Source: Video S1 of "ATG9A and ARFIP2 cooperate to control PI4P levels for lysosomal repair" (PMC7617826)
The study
The authors work mainly in cultured human HEK293A cells. They damage lysosomes with the drug LLOMe or with intracellular bacteria, and test what the membrane protein ATG9A, carried in small vesicles, and the PI4P-binding protein ARFIP2 do in the response.

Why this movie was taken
To look at ATG9A and lysosomes together in living cells that lack ARFIP2 (CRISPR knockout, HEK293A). The cells overexpress LAMP1-GFP (green), which marks the membrane of lysosomes and late endosomes, and mCherry-3xFLAG-ATG9A (magenta), which marks ATG9A-containing membranes; overlap looks pale or white. It is a single merged panel, a close-up of a small region of a cell. The live-imaging methods describe a Zeiss LSM 880 Airyscan confocal with a 63x oil objective. No LLOMe treatment is mentioned for this movie. The frame interval and total time are not given and no clock is printed; a scale bar is drawn but its length is not stated for this movie. Video S2 has the same markers, so the identification rests partly on the file name.

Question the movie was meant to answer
Where is ATG9A relative to LAMP1-positive membranes in these cells, and how does that change over time?

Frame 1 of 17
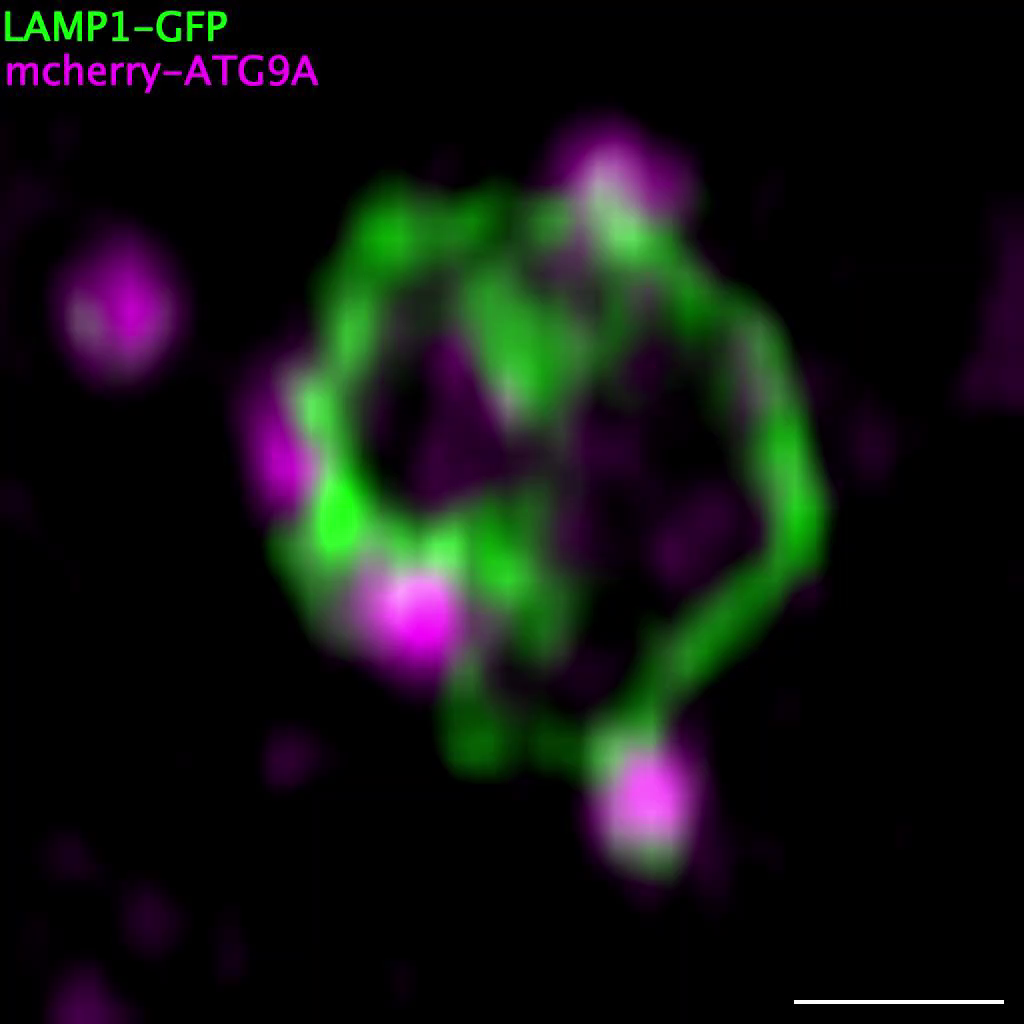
The LAMP1-GFP membrane belongs to a lysosome or late endosome, an acidic degradative compartment whose limiting membrane must stay sealed. ATG9A is a lipid scramblase that, from other work, cycles between the Golgi, endosomes and small vesicles (PMC10911177), and ATG9A membranes can carry PI4-kinases and ARFIP2 (PMC6504893). PI4P made on a damaged lysosome recruits lipid-transfer proteins that help repair it (PMC10561555). ARFIP2 binds PI4P, so cells lacking it test whether it controls how ATG9A arrives at, stays on or leaves lysosomes. No damaging drug is mentioned here.

At the start, ATG9A is already concentrated at a few discrete sites on the outside of the LAMP1 compartment rather than spread around it. Three or four bright patches abut the rim, and two overlap LAMP1 strongly, which suggests close contact or shared membrane, though overlap at this resolution cannot separate docking from fusion. Each patch is probably a vesicle cluster or an ATG9A-rich endosome. A much weaker ATG9A signal, about a tenth of the patch peaks, also fills the interior and is nearly absent from the cytoplasm just outside. It may be tagged ATG9A or mCherry taken in for degradation, since mCherry survives lysosomal acid (PMC6961211), or membrane above or below the plane.

LAMP1 also runs through the interior, so this may be several tightly packed organelles or one with infolded membrane. A separate ATG9A body nearby carries a little LAMP1. One frame cannot show whether these contacts are stable or transient.

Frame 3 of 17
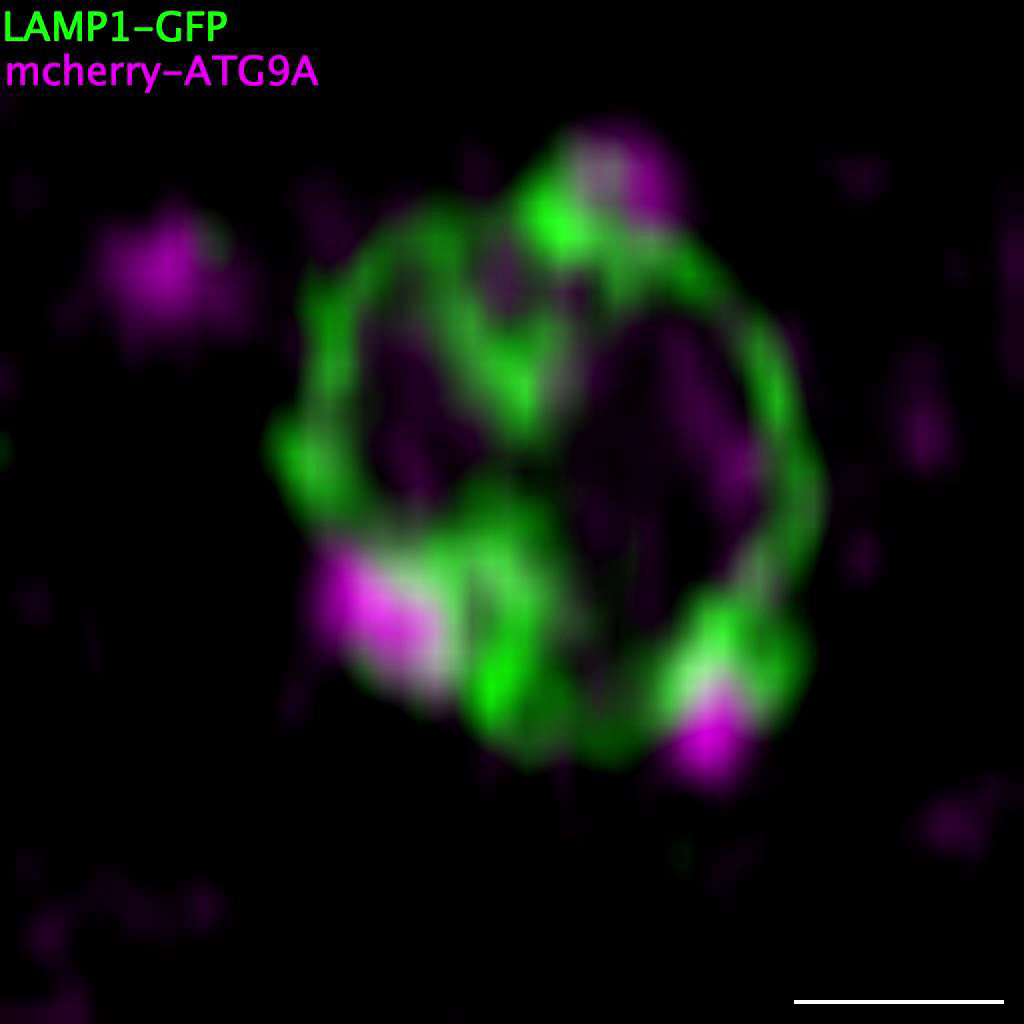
ATG9A stays tethered to the LAMP1 compartment while the contacts themselves shift, so they look persistent but mobile. Three patches still sit on the rim at roughly the same places. The one at the lower right has moved along the rim and now caps a thickened LAMP1 domain, with overlap mainly at their border, which fits apposed membranes better than complete mixing. The lower-left patch has lengthened along the rim and shares a pale border with LAMP1. The separate patch on the left flank is gone. The lower-left patch holds hardly more ATG9A signal than before, so detachment or a move out of the focal plane is likelier than the flank patch having joined it. The top patch has also lost about two fifths of its signal, by unloading or a change of focus.

The LAMP1 membrane is also remodelling: it bulges beside the upper ATG9A patch and encloses a small lumen near the lower-left one. This favours several small lysosomes or endosomes packed against larger ones, though folded membrane remains possible. Without ARFIP2, ATG9A can evidently remain at lysosomes, but there is no control here to show whether it stays unusually long.

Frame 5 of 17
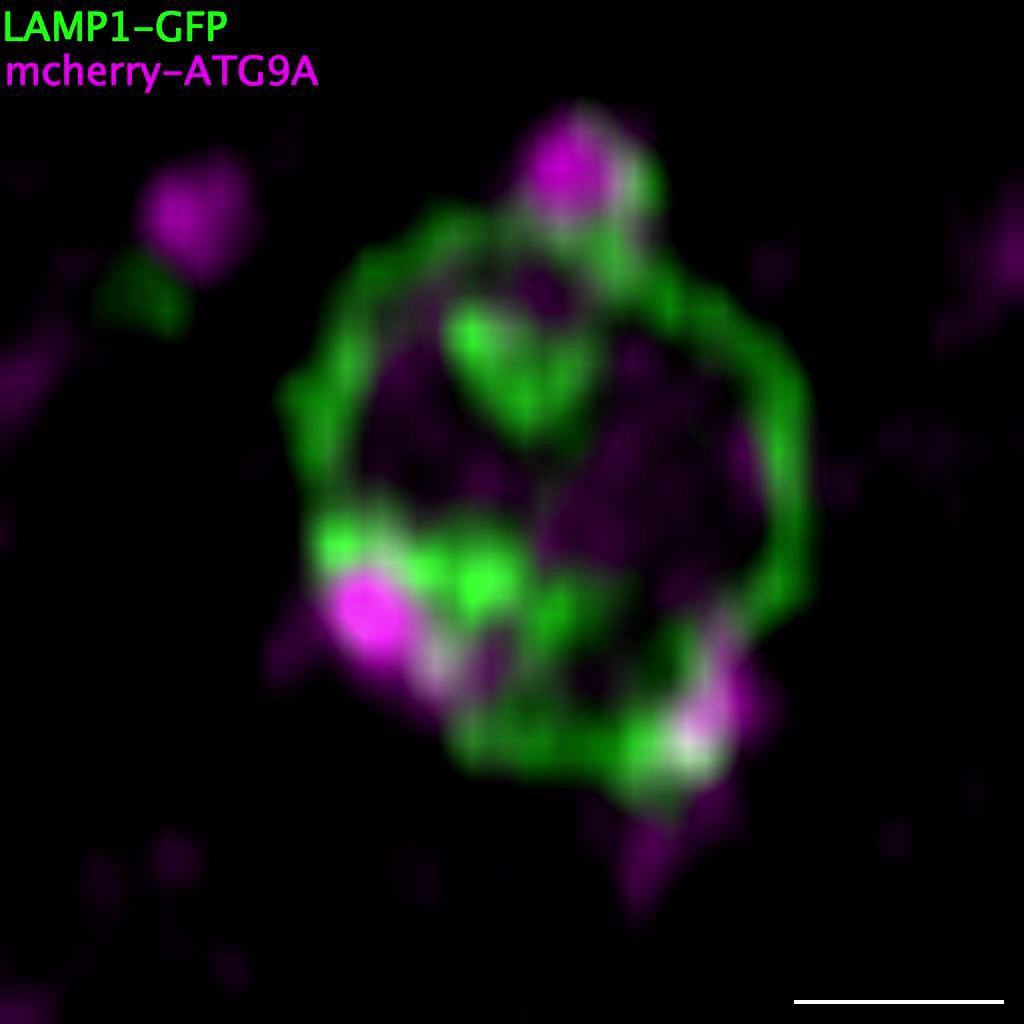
The ATG9A membranes keep their hold on the LAMP1 compartment while turning and reshaping against it, as tethered but flexible bodies would. At the top, ATG9A and the LAMP1 bulge have swapped sides, and LAMP1 now curves partly around a rounded ATG9A body. The pair may have rolled together, or ATG9A may have slid across the bulge. ATG9A signal there has risen by about 70%, so more ATG9A has gathered or come into focus. The lower-left patch has condensed into a tighter spot with a tail along the rim; its total signal is nearly unchanged, so this is mainly rearrangement of material already there.

At the lower right, ATG9A now spreads along the rim and overlaps LAMP1 more strongly, which weakens my earlier preference for simple apposition there: closer docking, membrane mixing or stacking in depth are all possible. A faint ATG9A extension points outward, but nothing is seen leaving.

Away from the cluster, the separate ATG9A body now abuts a small LAMP1 structure, so such pairing is not confined to the large compartment. The internal LAMP1 membranes have also shifted around small lumens, consistent with mobile packed organelles or folds.

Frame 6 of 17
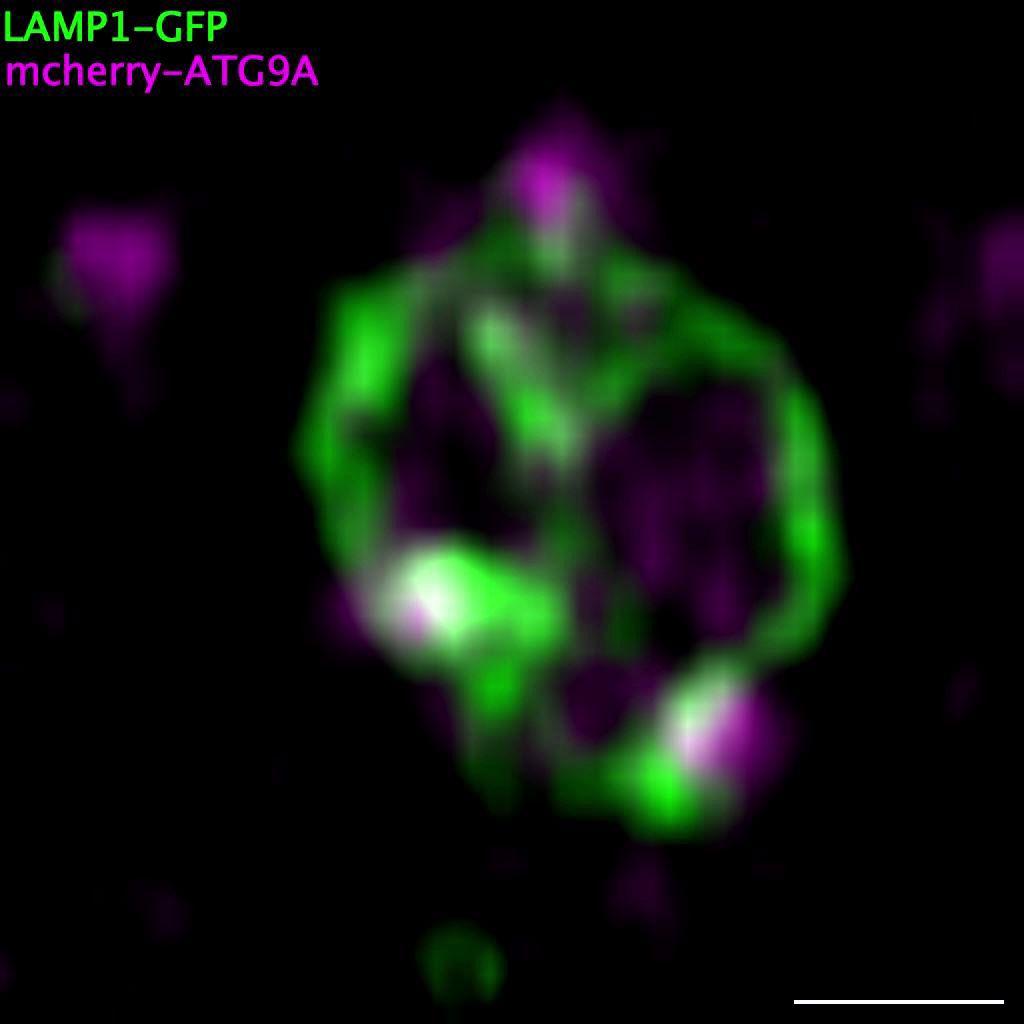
The ATG9A patch at the lower left loses its LAMP1-free part and what remains is in tight register with LAMP1. A bright body that sat just outside the rim, trailing a tail along it, now almost coincides with a thick LAMP1 domain and shows only a thin ATG9A fringe outside, while ATG9A signal at the site falls by about 40%. Closer docking or membrane mixing would explain the overlap but not the loss; rotation that stacks the two in depth, with some ATG9A leaving or going out of focus, fits both. The top patch dims by about a third as well, so a shift in focal depth is plausible.

The lower-right patch keeps its signal and its strong overlap with LAMP1, with ATG9A also showing on the outer face. That contact is the steadiest of the three over this interval. The faint ATG9A extension there is now a separate dim spot; it may have pinched off or its link may have left focus.

Inside, the LAMP1 V has opened into a septum reaching toward the centre, between two larger lumens. This favours tightly packed organelles over one vacuole, though a deep fold remains possible. The rim has thinned or opened at the bottom, probably as these units shifted.

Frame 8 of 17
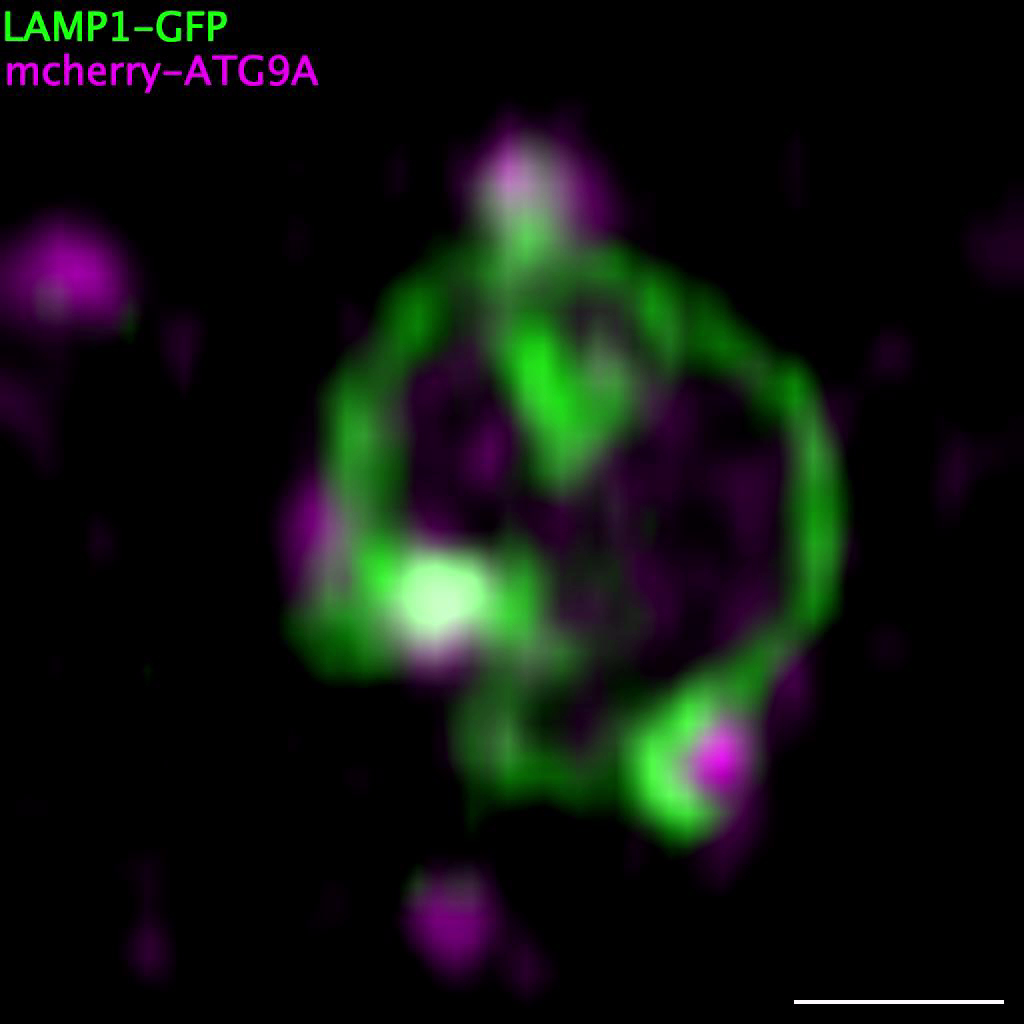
ATG9A holds the same three sites on the LAMP1 compartment, but each contact has taken a different form. At the lower right, ATG9A has condensed into a compact body in a LAMP1 cup with little overlap, so the two membranes are still distinct there. This fits an ATG9A vesicle cluster or endosome nestled against a lysosome, not one absorbed into it. At the lower left, the overlap is now almost complete and flanked by LAMP1 on both sides. Its persistence makes a passing alignment less likely, though stacking in depth is still possible. At the top, a LAMP1 protrusion reaches into the ATG9A patch.

A weaker ATG9A patch has appeared on the left flank, either newly docked or moved into focus. Below the compartment, an ATG9A body with a LAMP1 cap lies near where a small LAMP1 ring was; they may have paired, but identity is uncertain.

The septum has shrunk back to a V and the lower rim looks continuous again, so neither earlier change marked lasting division or opening.

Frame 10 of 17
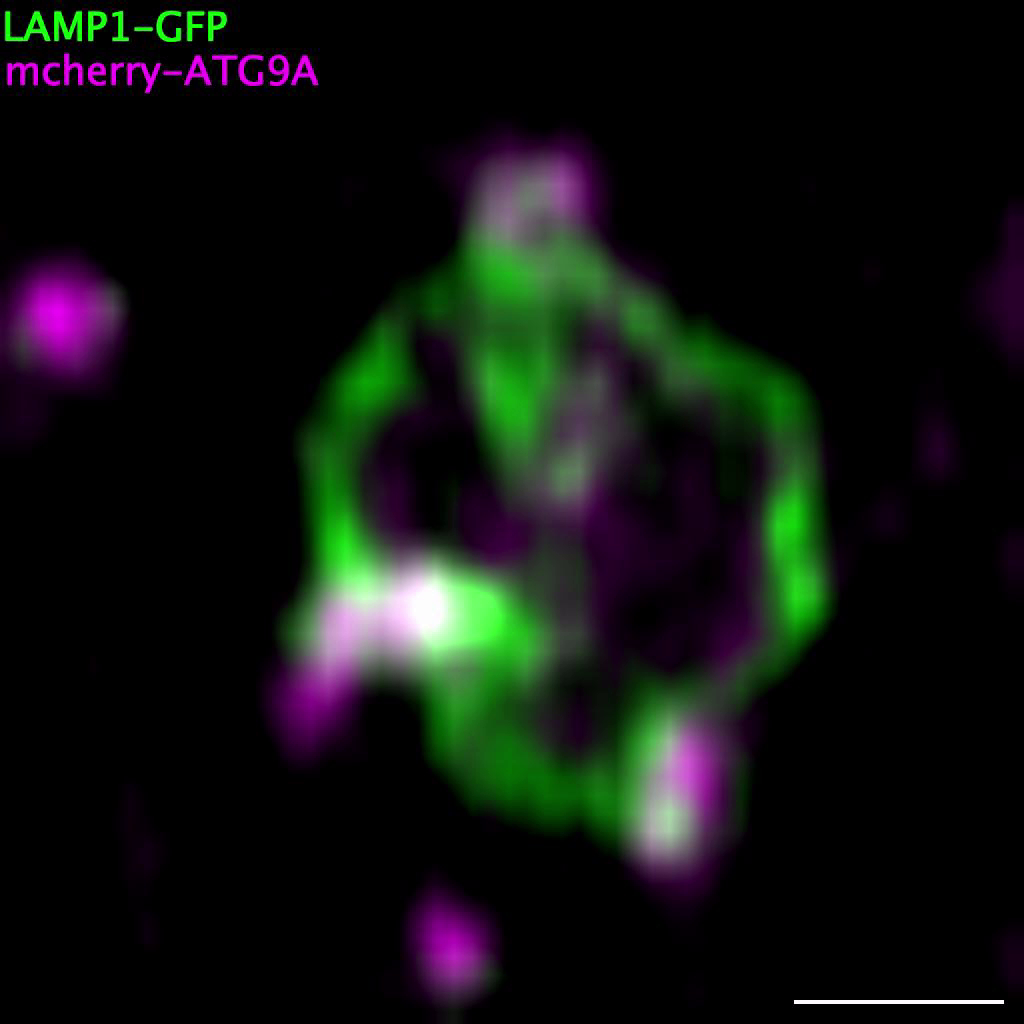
ATG9A expands its contact at the lower left, now the most ATG9A-rich site on the LAMP1 compartment. The compact overlapping body has become a band running outward across the rim and ending in an ATG9A tip almost free of LAMP1, while a LAMP1 domain with little ATG9A lies on its inner side. The left-flank patch is gone and may have slid down and joined this band, but the band holds roughly 45% more ATG9A signal than that patch and the lower-left body together, so new arrivals or a focus shift must have added to it. This graded arrangement weakens the idea of full merging here: an ATG9A endosome or vesicle chain partly overlying a lysosome fits better, though local membrane continuity remains possible.

At the lower right, the LAMP1 cup has flattened and ATG9A stretches alongside it, overlapping mainly at the lower end, so the contact reshapes without letting go. At the top, ATG9A still caps the LAMP1 protrusion.

A faint septum again extends below the V, suggesting that the internal partition tilts in and out of focus rather than repeatedly forming and retracting. Weak ATG9A now overlies one limb of this partition, so ATG9A is not strictly confined to the outer rim.

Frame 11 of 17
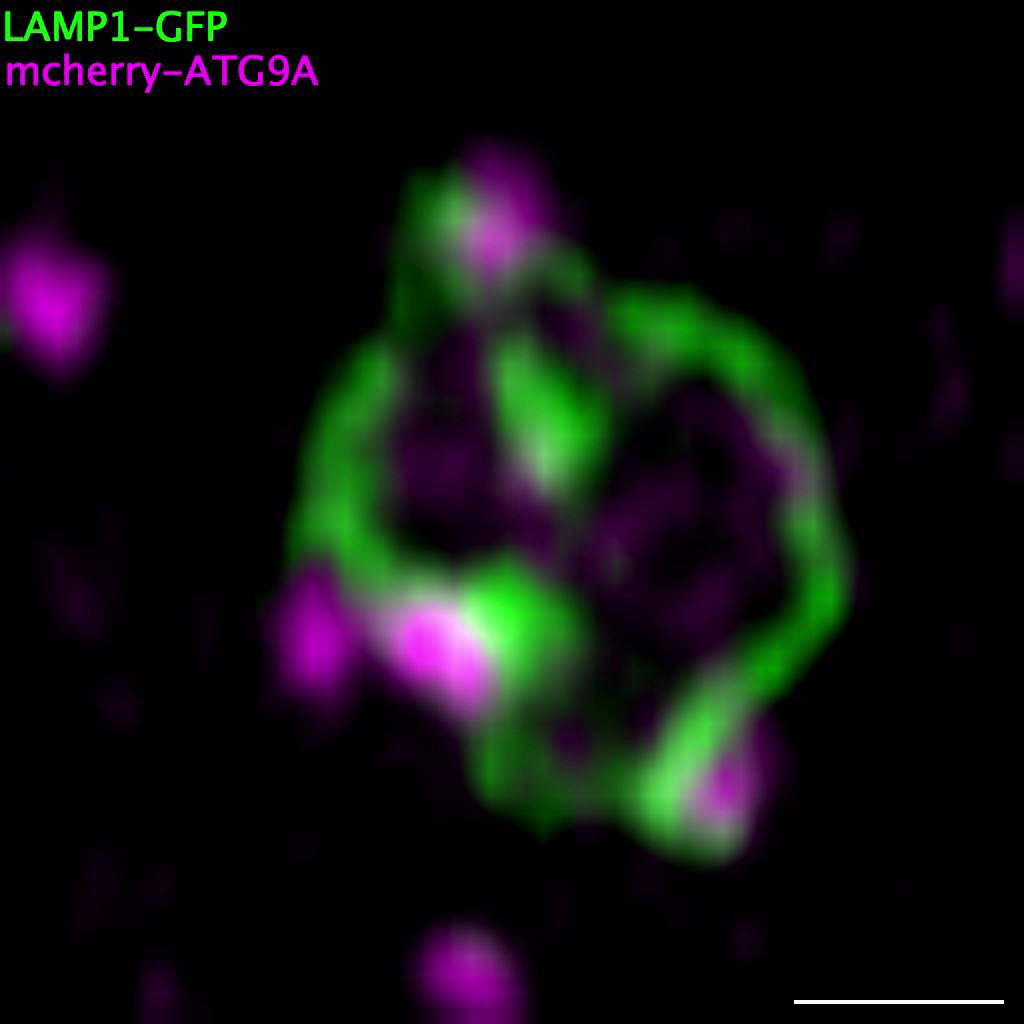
The ATG9A band at the lower left resolves into two bodies still joined by a dim neck, which suggests that this contact is made of separable units. The outer one, nearly free of LAMP1, sits against the outside of the rim. The brighter one stays pressed against the thick LAMP1 domain, with overlap now mainly along their shared border. The site as a whole keeps its ATG9A signal while the share lying over LAMP1 falls from about 80% to 50%, so the material has been rearranged rather than lost. Tethered ATG9A endosomes or vesicle clusters fit this better than ATG9A dispersing into the lysosomal membrane, and much of the earlier near-complete overlap was probably stacking in depth. Whether the band split or two neighbours simply moved apart is unclear.

At the lower right, LAMP1 curves around a smaller ATG9A spot again, so the cup flattens and re-forms without losing its partner. At the top, the LAMP1 protrusion now flanks ATG9A instead of lying beneath it.

Inside, the V has become a compact LAMP1 wedge with little visible connection to the rim. That favours a small organelle packed among larger ones, though a fold joined out of focus remains possible.

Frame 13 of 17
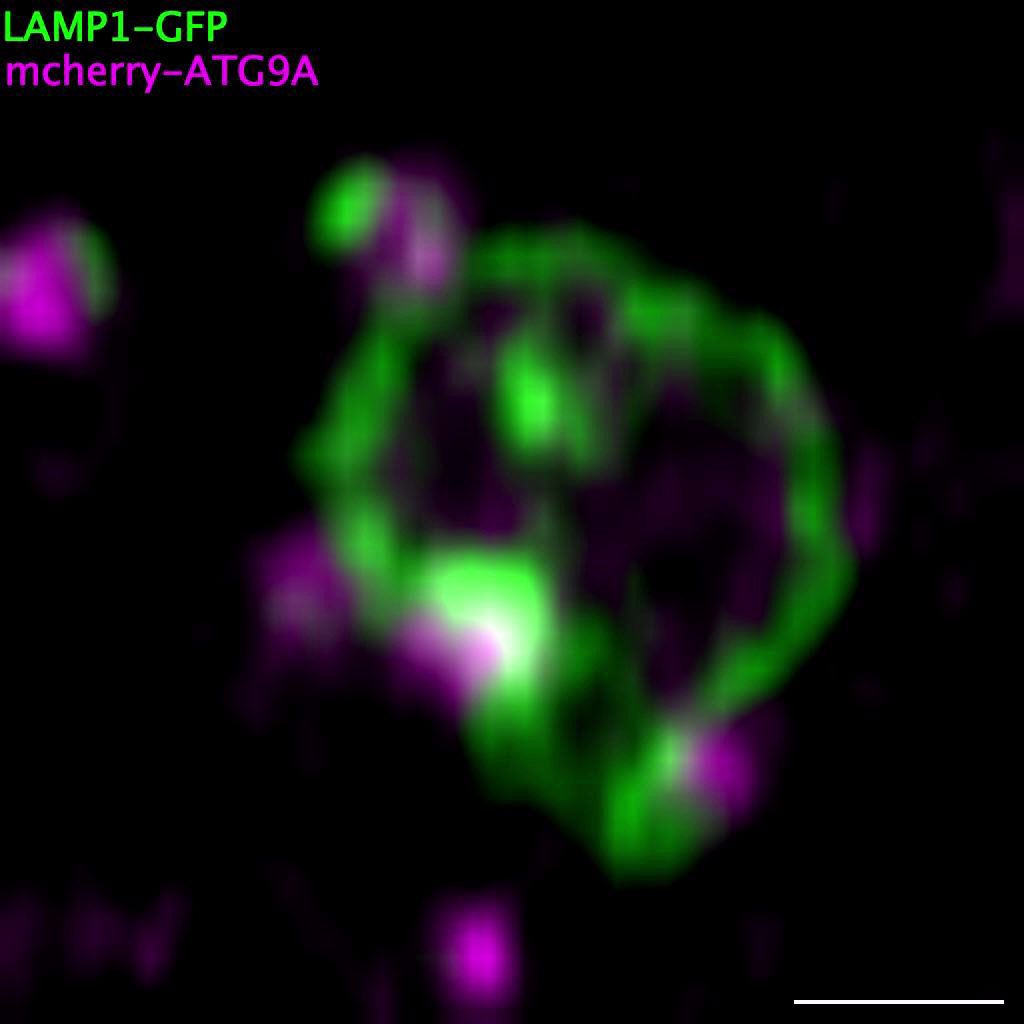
ATG9A at the top now bridges two LAMP1 membranes. The LAMP1 protrusion that flanked it has become a rounded body on its far side, while ATG9A has moved with it along the rim and still touches the large compartment. The protrusion may have pinched off, or a small lysosome tethered through ATG9A may have swung out; a link out of focus is possible. The LAMP1 rim beneath now closes into a smooth arc.

At the lower left, the inner ATG9A body keeps nearly all its signal, but LAMP1 now brightens over its core, so only an outer fringe is free of LAMP1. The ATG9A has been overlaid rather than lost; stacking in depth explains this as well as membrane mixing does. The outer body has dimmed by about a third and moved slightly up the flank, staying separate. At the lower right, ATG9A sits outside the rim again, largely out of its LAMP1 cup, and has lost about two fifths of its signal, so this contact is at its weakest so far.

Faint LAMP1 strands now run from the internal wedge toward the upper rim and the lower-left domain, so my case for an isolated organelle is weaker; a partition or fold seen at changing depth fits too.

